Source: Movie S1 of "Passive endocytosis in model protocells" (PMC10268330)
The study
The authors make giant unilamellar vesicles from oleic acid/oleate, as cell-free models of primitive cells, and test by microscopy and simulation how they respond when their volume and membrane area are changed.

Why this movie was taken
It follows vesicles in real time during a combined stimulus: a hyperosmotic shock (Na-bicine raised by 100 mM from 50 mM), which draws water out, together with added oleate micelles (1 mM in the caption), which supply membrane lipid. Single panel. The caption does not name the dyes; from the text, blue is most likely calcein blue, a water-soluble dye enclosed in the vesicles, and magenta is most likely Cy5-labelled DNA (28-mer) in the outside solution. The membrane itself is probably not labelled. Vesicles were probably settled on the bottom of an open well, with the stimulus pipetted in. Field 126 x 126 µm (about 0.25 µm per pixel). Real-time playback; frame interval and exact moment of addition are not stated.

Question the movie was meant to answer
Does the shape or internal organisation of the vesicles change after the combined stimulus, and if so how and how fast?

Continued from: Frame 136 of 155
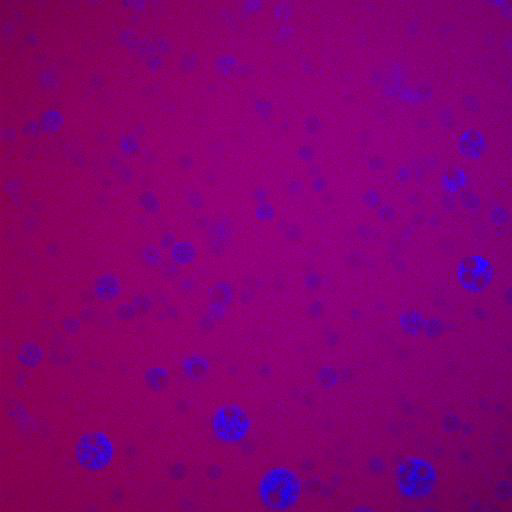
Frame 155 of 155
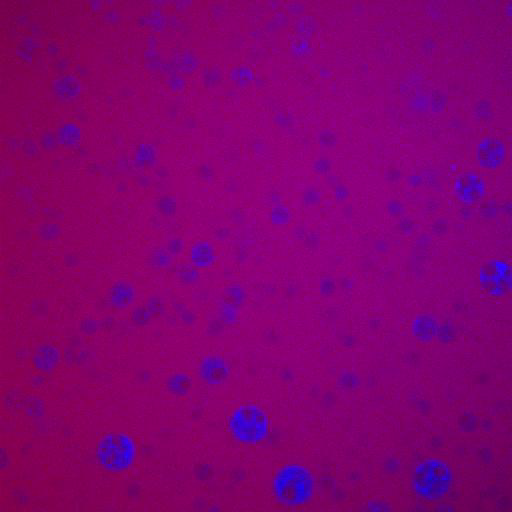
The protocells end the movie as stable multi-compartment vesicles. The largest stay round at about 9–10 µm as drift slows to about 0.25 µm per frame, so volume and membrane area still appear balanced. Their lumens keep excluding Cy5-DNA, although the probable calcein blue is by now about 40% weaker, relative to that exclusion, than at frame 66. With outlines unchanged, bleaching of vesicles that now linger in view, or selective leakage of the small dye, is likelier than swelling.

Their interiors keep changing. In the central large vesicle, scattered pockets give way to a few along one side, with lumen filling the rest. In the lowest, one pocket stays near the lower side. Mobile inner vesicles fit, but rotation or a shifted optical section would too. An irregular vesicle becomes round and pocketed at about 7 µm, through late relaxation or better focus. The touching pair remains separate.

Overall, collapse took a few frames and rounding tens, while the pockets persisted for roughly 90 more. Folding of surplus membrane around outside solution is the likeliest cause, but the movie cannot prove the necks sealed or separate salt's role from the micelles'.

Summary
These protocells are oleic acid/oleate membranes sealed around buffer. Water crosses the membrane readily and micelles can add lipid, so vesicle shape follows the balance of area to volume. Through frame 20 the vesicles stayed mostly filled and excluded the probable Cy5-DNA. They flexed and drifted, and both signals dimmed together at frames 12–13, probably an optical disturbance. Deformation probably began near frames 22–24, in small vesicles. By frames 31–32 several vesicles had collapsed into threads, crescents and shells, probably as water loss and perhaps lipid uptake left surplus membrane. They did not stay collapsed: from about frame 36 calcein-blue-poor pockets appeared, some carrying most of the outside DNA signal, and by frame 66 most vesicles had rounded up around them. Surplus membrane probably folded inward around that solution, as in endocytosis but without proteins. From frame 66 to 155 the largest stayed round, about 9–10 µm, while pockets rearranged without visible expulsion, and drift slowed. Over the same frames calcein blue faded by about 40% relative to DNA exclusion, which did not weaken. I saw no clear division.

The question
Yes: both shape and internal organisation change. Filled vesicles (frames 1–20) collapse within a few frames (about 24–32), then round over tens of frames into multi-compartment vesicles (36–66) that persist to frame 155. The movie answers clearly that the organisation changes, but only partly how and how fast. Inward folding around outside solution is the likeliest route, yet single sections do not resolve the necks, so sealing is unproven. Drift and focus changes prevented following most vesicles from start to finish. Without a frame interval or addition time, speed can be given only in frames. Without single-stimulus controls, salt and micelle effects cannot be separated. In phospholipid vesicles salt-like stress alone can make inward buds (PMC10859933). Here one outline also widened from about 7 to 10 µm as its pockets formed, which water loss alone would not explain; lipid uptake would fit, but so would a change of optical section.

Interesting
First, a compact vesicle that opened into a branched cluster at frame 32 gathered by about frame 40 and was ring-like at frame 52. Severe collapse may therefore be recoverable, with the membrane staying continuous through it. Confidence is fairly high for this vesicle, followed frame by frame, and moderate in general, because separate sections can hide connections. A membrane dye with fast volumetric imaging would test this.

Second, pockets shifted between frames 79 and 155 without visibly merging, while touching vesicles also stayed separate. Inner compartments may be mobile and resist fusion, perhaps through charged oleate headgroups. Confidence is moderate for mobility, since rotation could mimic it, and low for the cause. Bleaching DNA in one pocket would test sealing, and varying pH or salt would test the role of charge.

Third, neighbours collapsed at different times, in one row with the largest last (frame 31). Local stimulus arrival, vesicle size or initial slackness could set the timing. Confidence is high for staggering and low for cause. A microfluidic exchange with a tracer in the added solution could separate these.

Fourth, calcein blue faded after frame 66 while DNA stayed out and outlines held. Either the dye bleached once the same vesicles lingered in view, or the membrane slowly leaks small solutes but not DNA. Confidence is high for the fade and low for the cause. Imaging at lower light dose, with an unexposed field compared at the end, would separate these.

